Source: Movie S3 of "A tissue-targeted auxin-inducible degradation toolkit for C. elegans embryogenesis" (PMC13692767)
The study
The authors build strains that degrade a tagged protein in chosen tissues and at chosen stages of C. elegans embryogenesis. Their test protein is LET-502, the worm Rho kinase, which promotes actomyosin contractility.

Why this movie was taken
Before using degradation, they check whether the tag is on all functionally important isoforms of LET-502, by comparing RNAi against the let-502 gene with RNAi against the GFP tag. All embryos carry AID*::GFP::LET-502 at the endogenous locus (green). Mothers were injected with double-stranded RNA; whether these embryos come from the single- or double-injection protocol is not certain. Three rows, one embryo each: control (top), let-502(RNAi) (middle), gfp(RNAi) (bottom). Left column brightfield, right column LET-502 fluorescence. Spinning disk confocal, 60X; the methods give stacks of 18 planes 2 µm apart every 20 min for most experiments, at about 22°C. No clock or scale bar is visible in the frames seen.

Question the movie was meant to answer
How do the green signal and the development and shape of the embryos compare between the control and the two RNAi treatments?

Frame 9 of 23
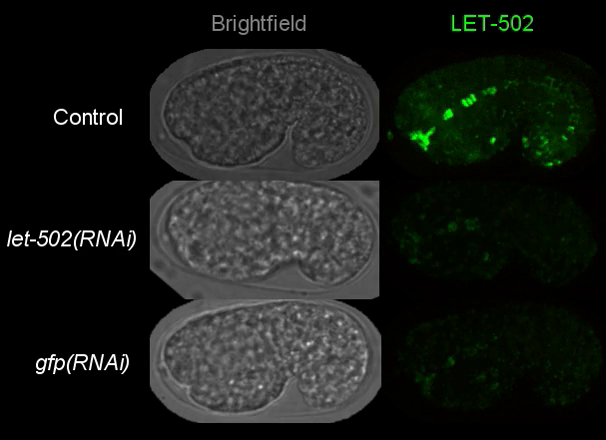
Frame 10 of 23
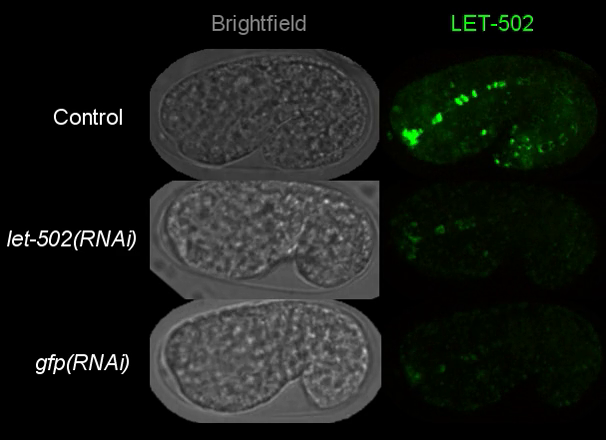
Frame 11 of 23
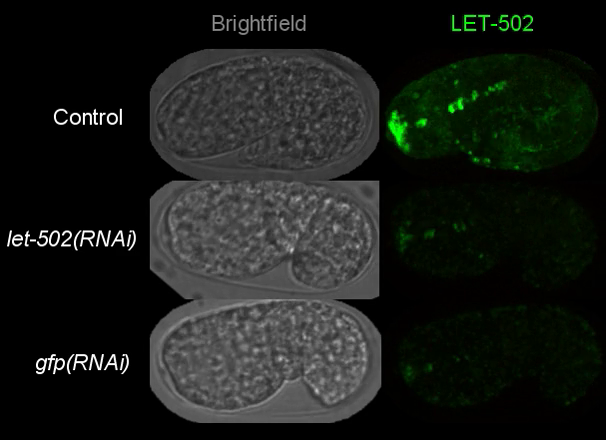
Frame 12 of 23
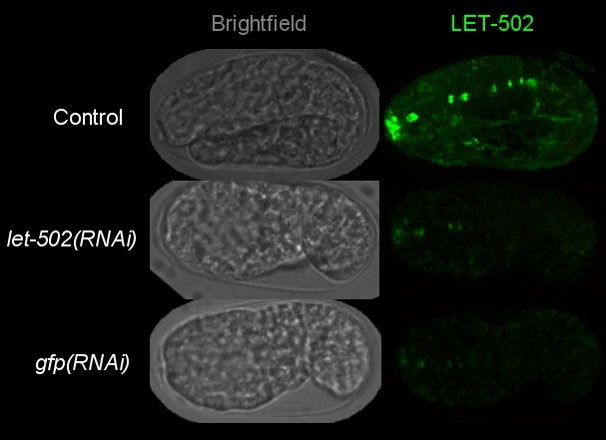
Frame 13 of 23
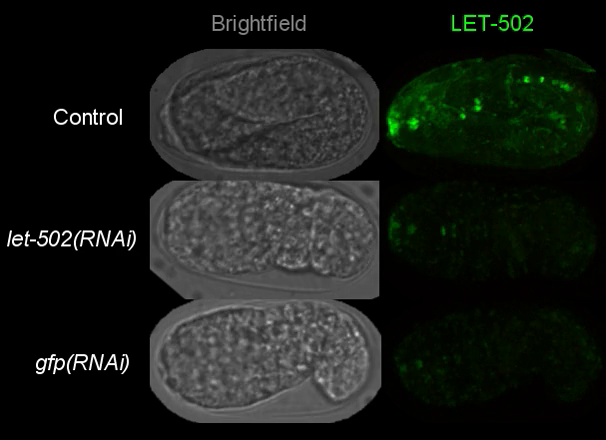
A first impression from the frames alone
The nose-to-second-cluster gap shortens equally with and without normal LET-502. Seen: between frames 10 and 12 the gap from the nose cluster to the next cluster shrinks by roughly a third (by eye) in the control. The faint matching gap in let-502(RNAi) shrinks by about the same amount over the same frames, then stays nearly constant. The notes describe forward cluster movement in the control but miss this match. Known: the pharyngeal primordium is linked to the mouth epidermis through arcade cells, and this linkage is followed by a pulling-together step. Inference: this may be that step, running on schedule although elongation fails. If so, foregut attachment and body elongation differ in how much Rho kinase they need, or pharyngeal cells manage with their residual kinase.

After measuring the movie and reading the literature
Foregut tip nears mouth despite depleted Rho kinase
In two of two worm embryos given RNAi against Rho kinase, whose bodies failed to lengthen, a bright spot at the front of the foregut still drew up to the future mouth about as closely as in the one control, although some kinase remained at that very spot.

What is untested comes first. No marker identifies the second spot, no attachment is visible, no depth data exist, and no embryo lacks Rho kinase at the spot. There is one embryo per condition.

As a worm embryo starts to lengthen, its foregut joins the future mouth. Tagged LET-502, the Rho kinase, lights up the nose tip and a row of spots along the foregut midline. The reader saw the gap between nose and next spot close alike in control and let-502(RNAi).

That is seen in 3 of 3 embryos of this movie. From frame 9 to 13 the gap falls from 35.5 to 21.6 px in the control and from 31.3 to 17.1 px in gfp(RNAi); in let-502(RNAi) it falls from 28.5 px at frame 10 to 17.3 px at frame 14. In the control and let-502(RNAi) the next gap grows meanwhile, which rigid head tilt would not do. In gfp(RNAi) it does not, and nose-to-third distance shrinks from 60 to 43 px, so part of that closure may be tilt. let-502(RNAi) also lags about one frame, and its gap later widens to about 25 px.

In the epidermal-degradation movie, the untreated embryo repeats the closure (32.1 to 20.9 px). The treated embryo shows a short gap throughout, 19.6 falling only to 16.7 px; its nose spot appears too late to show closure.

The best reading is the known mouth-forming step, in which arcade cells and anterior pharynx meet the mouth, surviving a LET-502 level too low for elongation. Later foregut lengthening does not survive in let-502(RNAi): nose-to-third distance stays near 50 px against 81 px in the control. The cause is open, since residual kinase at the spot, roughly a quarter of the control's displayed and partly saturated signal, may suffice.

The source paper reports that pharyngeal degradation leaves viability and larval shape normal. I found no such gap in its passages or in Figures S1-S3; its main figures could not be viewed. The nearest paper I opened, PMC4395870, shows that let-502(RNAi) in a sensitised mutant slows an attachment-dependent mouth ingression, lets it reach normal depth by twofold, and then stops it. What is left as new is this gap, in an unsensitised strain.

I rate it a modest new case of a known kind, largely expected. The deciding test is 3D imaging every 1-2 minutes with arcade and pharynx markers, removing LET-502 from arcade cells.

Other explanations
1. Residual LET-502 at c1/c2 is enough (about 0.5 as the reason closure survives; compatible with the main account). For: visible there, roughly a quarter of control in display units; foregut LET-502 also bright in +AUX. Against: pharyngeal degradation tolerated, though its promoter may miss arcade cells (inference).
2. Tilt or projection as the main cause (about 0.1 in control and let-502, 0.3 as a large contributor in gfp). Against: neighbouring gaps change in opposite directions in control and let-502. For: in gfp both gaps shrink and the share falls only 0.52 to 0.38-0.40. Out-of-plane bending not excluded in any.
3. Nose blob changing shape (about 0.15 as a contributor). For: Y-shaped at frame 9, compact later. Against: stable over 9 settings in control, and in let-502 frames 10-15.
4. Clusters not homologous between embryos (about 0.1). For: no markers. Against: same order, time of appearance (frames 8-9) and c3 doublet.
5. Splice or display artefact (under 0.05): only let-502 frame 18 is blank; not used.

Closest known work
PMC4395870 (opened in passages), nearest: pharynx-mouth link forms between comma and 1.5-fold; in mec-8; sym-4 embryos let-502(RNAi) slows keyhole deepening yet reaches about 6 um, as in control RNAi, at twofold, then stops with elongation; keyhole formation needs pharynx attachment. Same: early mouth-foregut step survives let-502(RNAi), later change follows elongation. Differs: sensitised mutant, measures keyhole depth. Left as new: the nose-to-spot gap itself under LET-502 depletion in an otherwise unsensitised strain.
PMC7900421 (opened in passages): arcade apical constriction links mouth to pharynx, with NMY-2 and MLC-4 at the mouth; no LET-502 depletion in what I read.
PMC13072950 (review, opened in passages): cites Portereiko 2004, Von Stetina 2015, Grimbert 2021 on arcade polarity and rosette; originals not opened.
PMC7544503 (opened in passages): pharynx retraction and neuroectoderm; not this gap.
PMC3764189 (title and abstract only): linking of epithelial tubes.
PMC13692767 (source): pharyngeal degradation tolerated.

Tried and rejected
Rigid tilt as main cause: rejected in control and let-502 by opposite changes of neighbouring gaps, not rejected in gfp. Centroid choice: 9 settings agree, except let-502 frame 9 and frame 16 (19.5-24.1 px). Bad fits discarded: gfp frame 14 (9.4 px, windows merged), +AUX frame 18 (4.0 px; 7.9-16.1). The epidermal-degradation embryo as a repeat of closure: withdrawn, since only the final distance is shown. 'Equally', 'on schedule', 'without normal LET-502' and 'nearly constant' were each narrowed. media-4 unusable.

